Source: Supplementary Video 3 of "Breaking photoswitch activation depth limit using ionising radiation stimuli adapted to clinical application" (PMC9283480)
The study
The authors made GdAzo, an azobenzene photoswitch joined to a gadolinium chelate. It exists in a cis and a trans form. They ask whether ionising radiation at radiotherapy doses can switch it, and whether this has any effect on cancer cells.

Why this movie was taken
It is the combined-treatment condition, to be compared with two control movies (gamma rays without the compound; compound without irradiation). Human pancreatic cancer cells (PANC-1) are in PBS with cis-GdAzo (850 µM) and propidium iodide (PI, 1 µM), and receive 2 Gy of gamma rays 2 min after the compound is added. Single panel: bright-field (transmission) image in grey overlaid with PI fluorescence in red, by live-cell confocal imaging with a 10x objective. PI is a dye used to report permeabilised cells. The first frame is labelled "Before irradiation"; later images were taken every 5 min over 30 min after irradiation. White arrows were added by the authors at fixed positions. Scale bar 125 µm.

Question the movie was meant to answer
Do PI staining and the appearance of the cells change over the 30 min after irradiation in the presence of cis-GdAzo, and if so, in which cells and when?

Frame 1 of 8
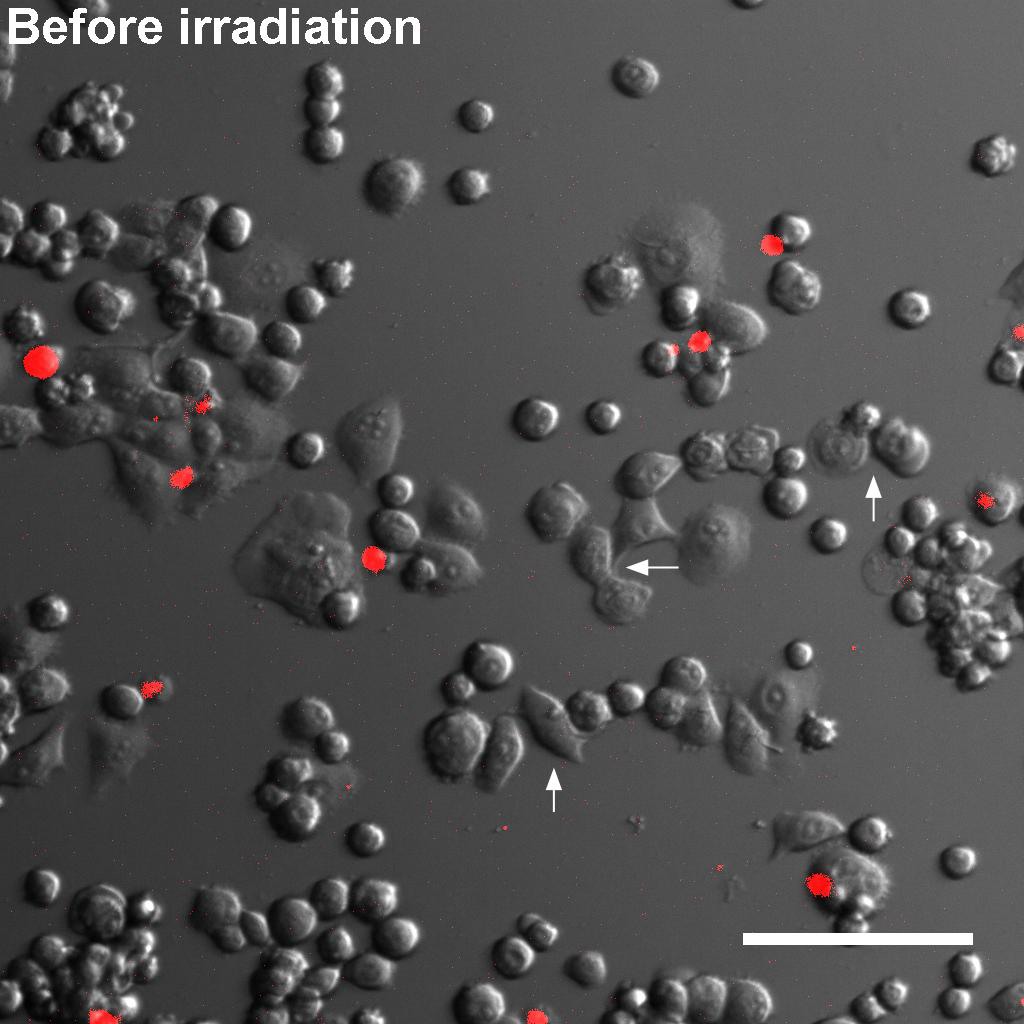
These PANC-1 cells are mostly keeping their plasma membranes sealed, the baseline the experiment needs. An intact membrane excludes the charged dye PI; if it is breached, PI enters, binds nucleic acids and brightens strongly, so the signal reports permeability rather than the cause of death. About a dozen compact, nucleus-sized or smaller PI spots mark cells or dead remnants that were already permeable, and these cannot be attributed to the radiation.

The population is mixed. Some cells are spread and anchored, with visible nuclei and nucleoli, including the PI-negative cells beside the three arrows. Many others are round, single or clumped, probably loosely attached or stressed, and a few are knobbly, as blebbing cells can be. Rounding alone is therefore a poor sign of death here, since many round cells exclude PI. One pale, flattened cell beside the large cluster carries only faint PI specks and may already be compromised.

The test is whether 2 Gy plus cis-GdAzo makes PI-negative cells permeable within 30 min. In most cultured cells, DNA damage from 2 Gy alone takes hours to days to kill, so a rapid, widespread rise would suggest a more direct membrane effect, possibly from the azobenzene switching shape. Only the controls can separate that from compound toxicity or stress in PBS.

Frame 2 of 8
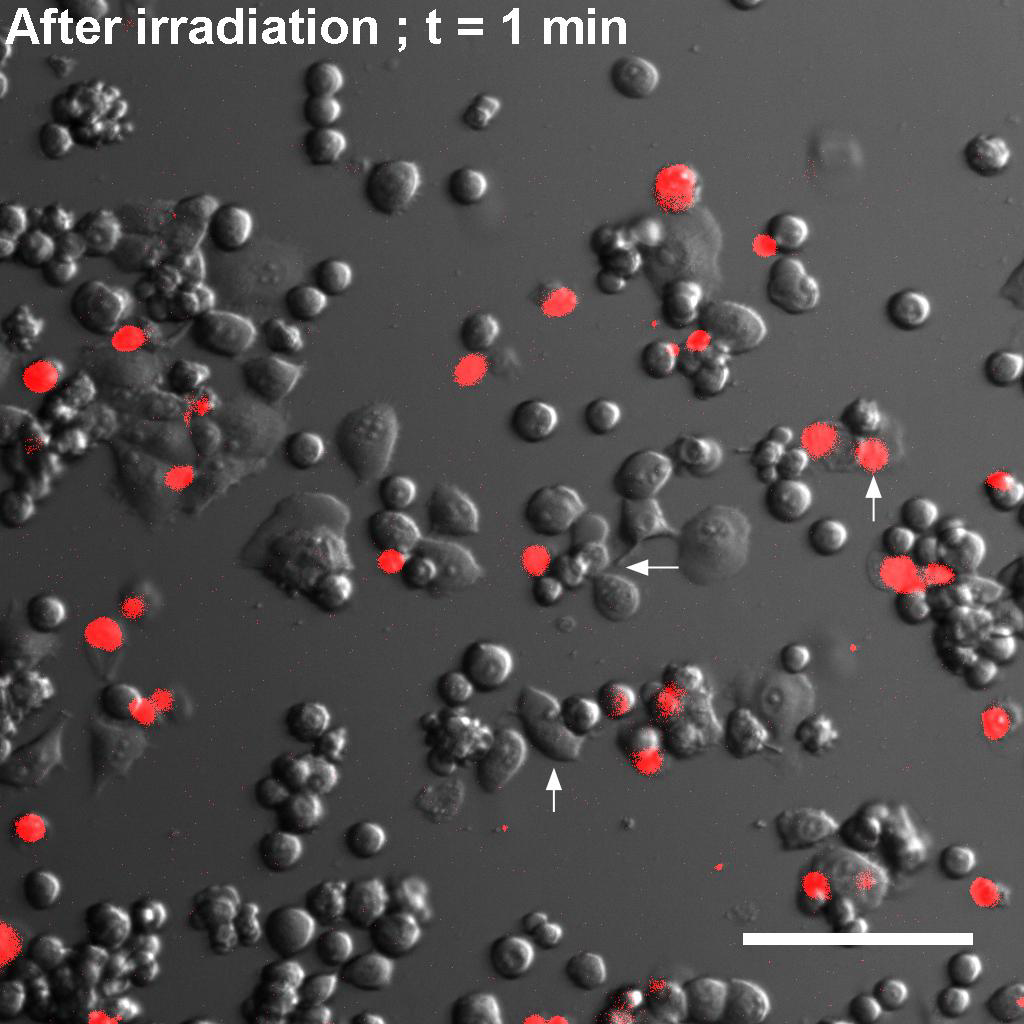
Membrane failure has spread to cells that were sealed before irradiation, though only a minority. PI-positive bodies have roughly tripled. The two cells at the upper-right arrow now have filled, round PI-stained nuclei within thin, faint cell bodies, suggesting that contents leaked out and PI reached the nuclear DNA. The pale cell suspected earlier, beside the clump below that arrow, now stains strongly, so part of this rise completes damage already under way.

Other anchored cells are changing shape while still excluding PI. The spindle-shaped cell between the lower-arrow cell and its broad spread neighbour has shortened and turned knobbly, and a wedge-shaped cell beside it is covered in small lobes. This looks like contraction with blebbing, in which membrane bulges away from the cortex. The lower-arrow cell stays elongated and PI-negative. The left-arrow cell is also PI-negative; the rounded lobes over it are probably loose cells that settled there together with a PI-positive body, rather than its own blebs.

Many stained bodies lie where no cell was before, so drift or detachment inflates the rise. The clock starts after irradiation, so the true interval is longer than 1 min, and compound exposure or handling could contribute.

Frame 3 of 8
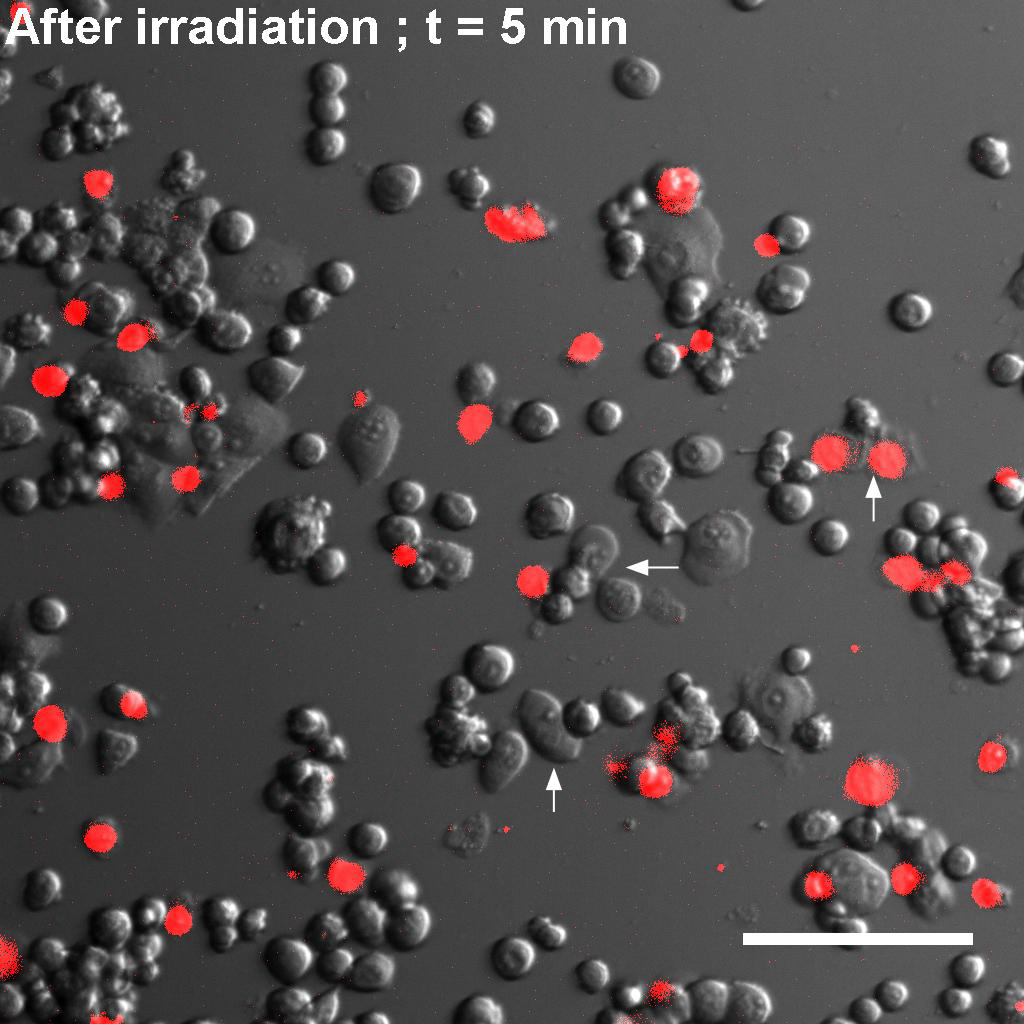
The main change now is in the cell cortex and adhesions: anchored PANC-1 cells are letting go and contracting while their membranes still exclude PI. The broad, flat cell left of centre has pulled in its thin margin and become a compact ball covered in blebs, and a smooth oval cell near the top-centre cluster has also become knobbly, both without PI. At the left arrow, the thin process from the angular neighbour has gone as that neighbour contracted. The left-arrow cell itself is smoother in outline and less elongated, with a visible nucleus, and small round cells now rest against it. Actomyosin contraction with loss of attachment probably drives this, although PBS, which may lack divalent ions, could contribute.

PI-positive bodies increase only modestly in number, and several bright ones, including one large body, sit where no cell was before, so they probably drifted in. Near the lower arrow, some stain has moved off round cells that look intact, so stain lying over a cell is not always stain inside it. The stained pair at the upper-right arrow persists, with slightly larger nuclei; the lower-arrow cell remains PI-negative.

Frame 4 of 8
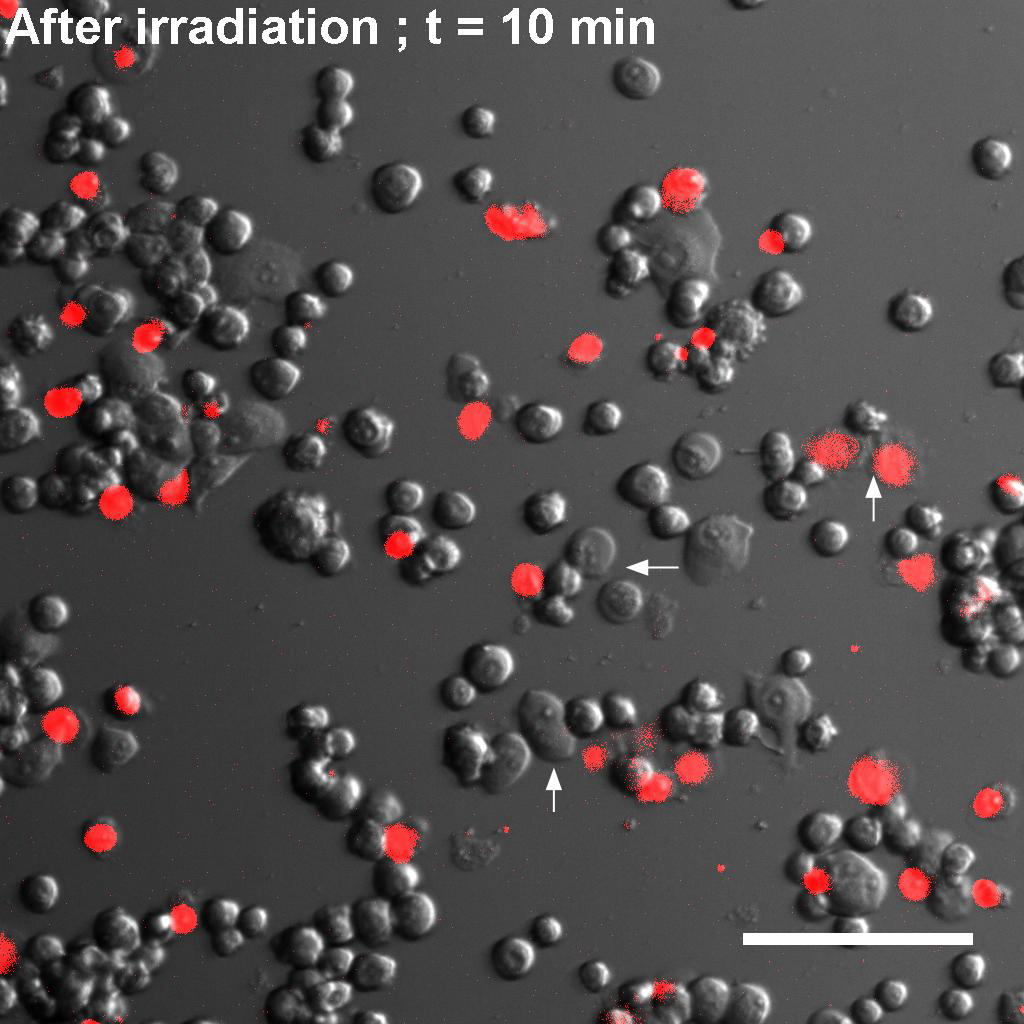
Cell contraction is outrunning membrane failure: more anchored PANC-1 cells round up, yet few newly take up PI. The teardrop cell left of centre has drawn in its pointed end and become a ball, and a wedge-shaped cell at the edge of the large cluster has lost its corners, both without PI. The left-arrow cell is also rounder. The spread cell to the right of the lower-arrow cell has narrowed, leaving a thin tail that is probably a retraction fibre still stuck to the substrate. Cortical tension is probably winning over weakening adhesion.

Several knobbly cells or groups now look smooth, consistent with bleb retraction and a cortex that still works, although loose groups have also turned. The large blebbed ball stays knobbly.

PI-positive bodies change little in number, and some have moved with loose neighbours. At the upper-right arrow, the left nucleus is fainter and more diffuse, perhaps from swelling, chromatin loss or a focus shift. The lower-arrow cell still excludes PI.

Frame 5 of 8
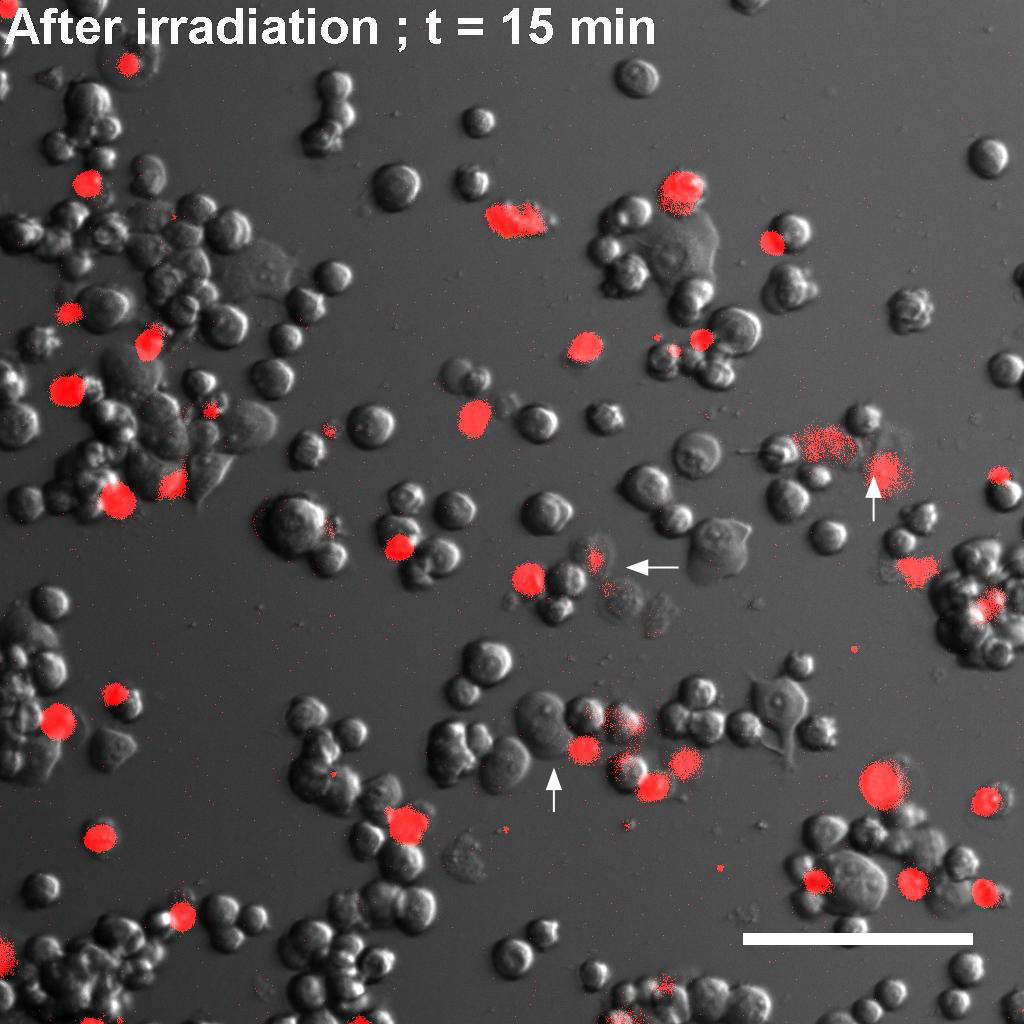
The cell at the left arrow has now lost its membrane barrier, giving the clearest sequence so far: an anchored, PI-negative cell retracted, rounded up, then became permeable within one 5 min interval. Its body has turned pale and ghost-like, probably because cytoplasm leaked out and its refractive index fell, while PI stains only a small central patch, consistent with dye beginning to reach the nucleus. The round cell just below has faded similarly but shows only PI specks at its edge, so contents may escape before much dye binds.

Elsewhere, contraction and blebbing continue with little new rupture. The lower-arrow cell is rounder yet PI-negative. The large blebbed ball and the knobbly cell near the top-centre cluster are now smooth and still refractile, suggesting bleb retraction or swelling that absorbed the blebs, while other round cells have newly become lobed. A few PI specks have appeared along the margin of the large ball, outside its refractile body, so material at its edge may already be leaky.

At the upper-right arrow, both nuclei are now dimmer and more diffuse though neighbours remain sharp, which favours chromatin swelling or loss over a focus shift.

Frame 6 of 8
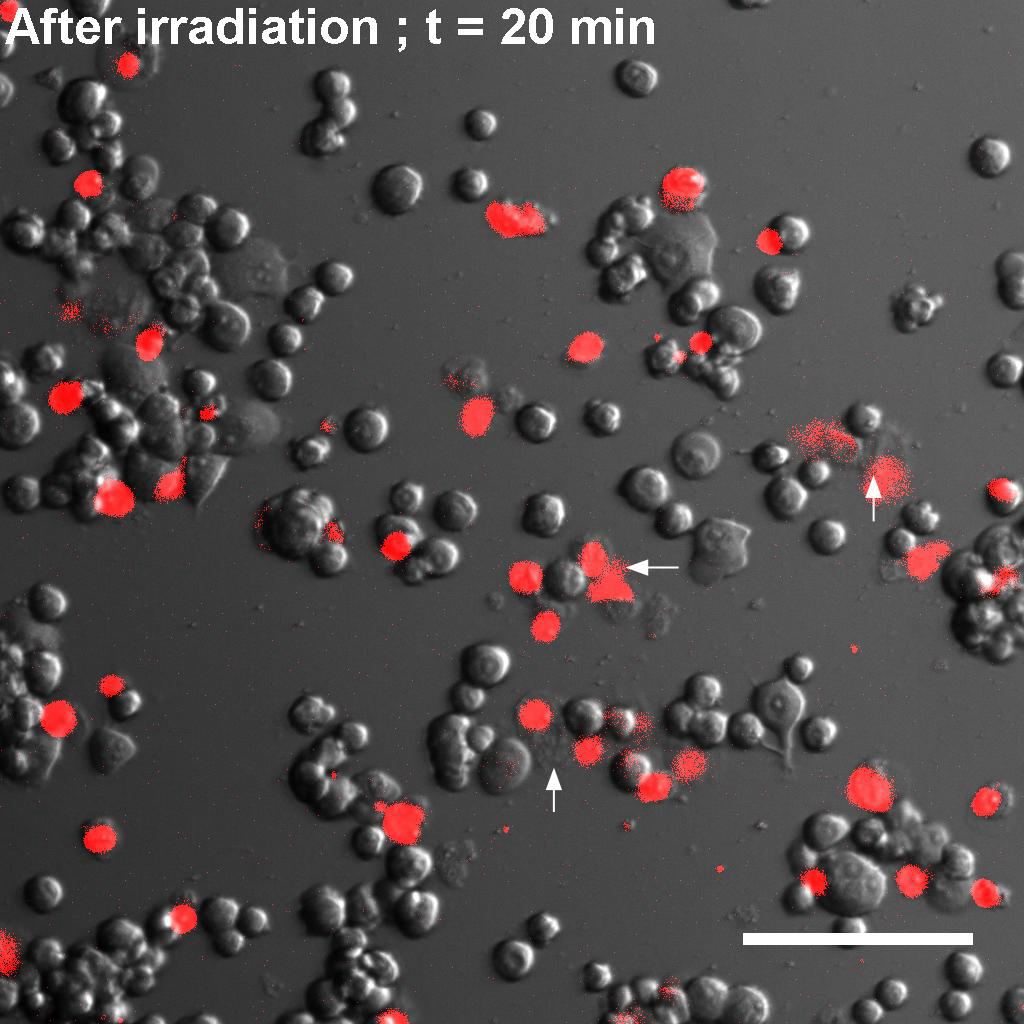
Membrane failure now reaches the cell at the lower arrow. It was rounding but PI-negative 5 min ago; now only a pale, granular remnant remains, with a compact PI-filled nucleus at its far edge. Loss of refractility and nuclear staining fell within one interval, so its barrier probably failed abruptly after slower contraction.

At the left arrow, the small PI patch has filled out to nuclear size, and strong stain now covers part of the faded cell below. This supports the earlier idea that cells pale before PI binding catches up. A cell in the large upper-left cluster has likewise turned ghost-like with scattered PI specks, perhaps the same early stage. A small round cell beside the left-arrow group has given way to a PI-positive body next to a faint ghost outline, so it probably failed in place.

Failure remains patchy: most cells, including the narrowed cell with the tail, stay PI-negative. The large ball has pushed out big lobes again, so its smoothing was temporary, favouring bleb retraction over terminal swelling. PI specks along its margin have increased, however, and a small stained patch sits between it and its round neighbour, so it cannot be assumed fully healthy.

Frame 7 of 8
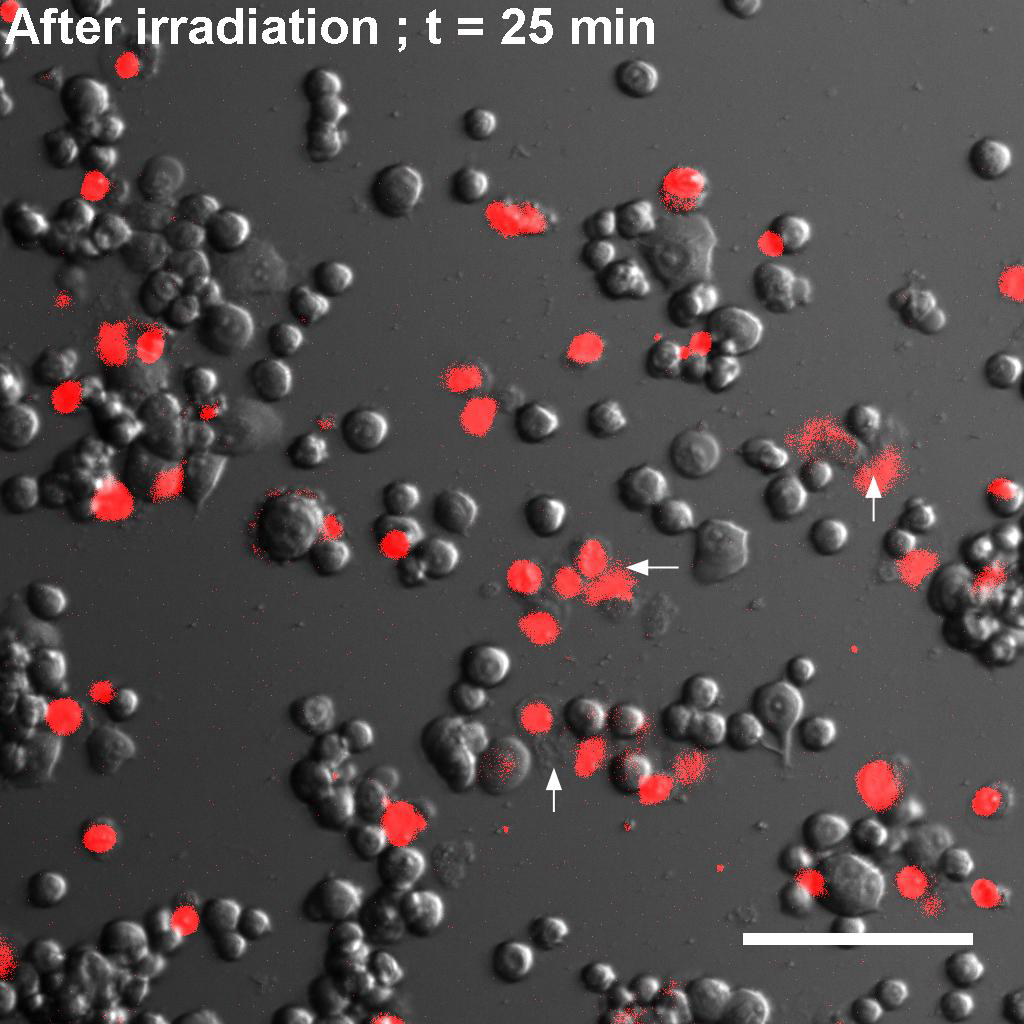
Membrane failure is now being completed in cells that had already faded. The ghost-like cell in the large upper-left cluster has gone from scattered PI specks to a filled, nucleus-sized body, and so has a pale, speckled cell below and left of the top-centre cluster. This strengthens the idea that loss of cell contents precedes full PI binding to nucleic acids, by minutes in these cells.

New cells also join. The refractile round cell within the left-arrow group has been replaced by a compact PI-stained nucleus, so its barrier failed within 5 min. A broad, soft-edged cell in the lower-right group has turned to a ghost with diffuse PI. The large smooth cell left of the lower arrow shows faint PI over its nucleus while its outline persists, perhaps a smaller or slower leak; paling first is therefore not universal.

At the upper-right arrow, the right nucleus has become irregular, consistent with continuing nuclear breakdown. Elsewhere the angular cell right of the left arrow has blunted its corners without PI. The large ball has withdrawn its big lobes but its surface stays rough, and PI now outlines more of its margin while its centre remains unstained. Most cells still exclude PI.

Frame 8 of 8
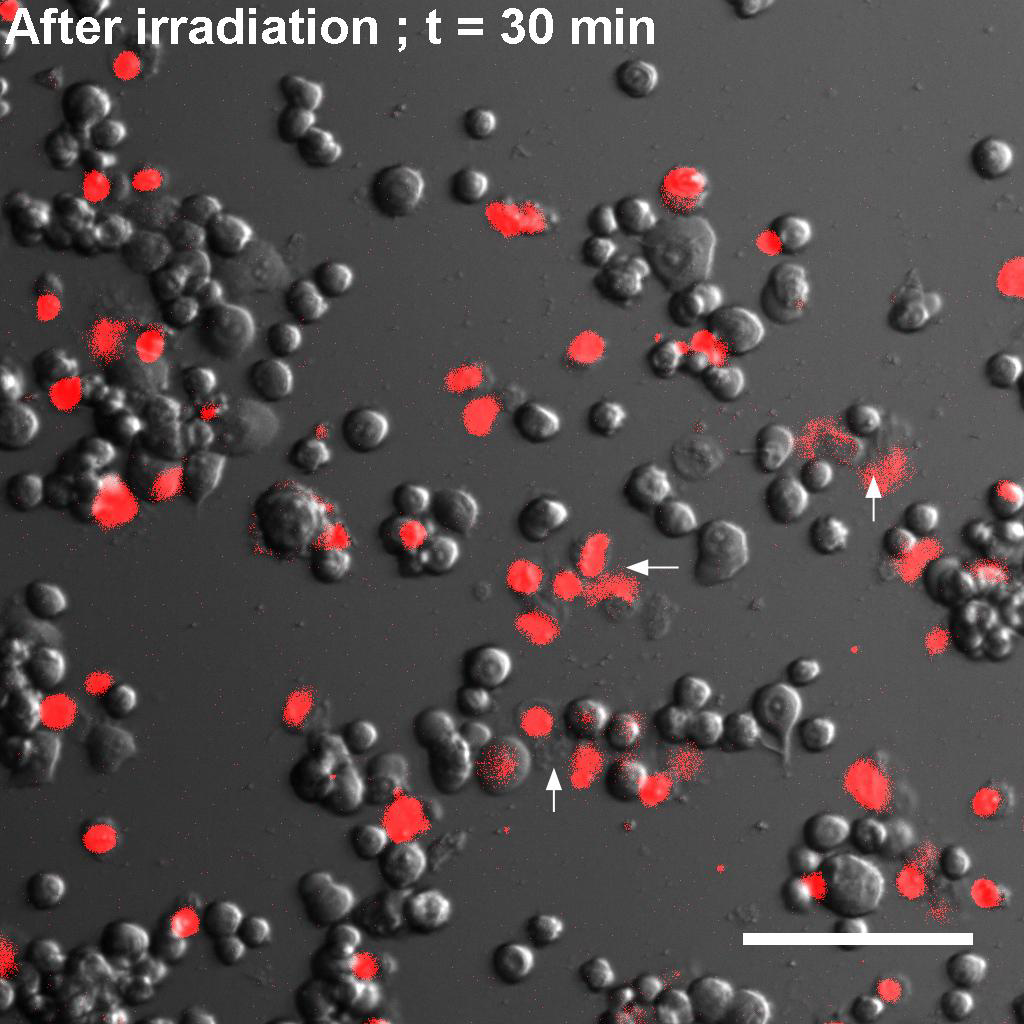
Membrane failure is still recruiting cells at 30 min, by both routes seen earlier. The smooth round cell between the left-arrow and upper-right-arrow groups has turned pale and ragged with almost no PI, probably an early loss of contents before dye binding. An isolated round cell left of the lower arrow, sealed 5 min ago, now appears as a PI-filled nucleus beside a faint remnant. A small round cell near the lower right edge has been replaced in the same way. About eight PI bodies lie where none did 5 min ago, more than in the preceding intervals, although a few may have moved in.

The large cell left of the lower arrow keeps its outline while its nuclear PI strengthens, supporting a slower leak. In the large upper-left cluster, the nucleus that had just filled with PI at 25 min is already dimmer and more diffuse, as at the upper-right arrow, suggesting chromatin swelling or loss soon after rupture; PI brightness therefore need not keep rising after death.

The big ball remains rough, with stronger PI around its margin and on a body wedged between it and its neighbour, but no stain over its centre. The angular cell right of the left arrow has contracted further. Most cells, including the tailed one, still exclude PI. The rise is real but patchy, and only the controls can assign its cause.

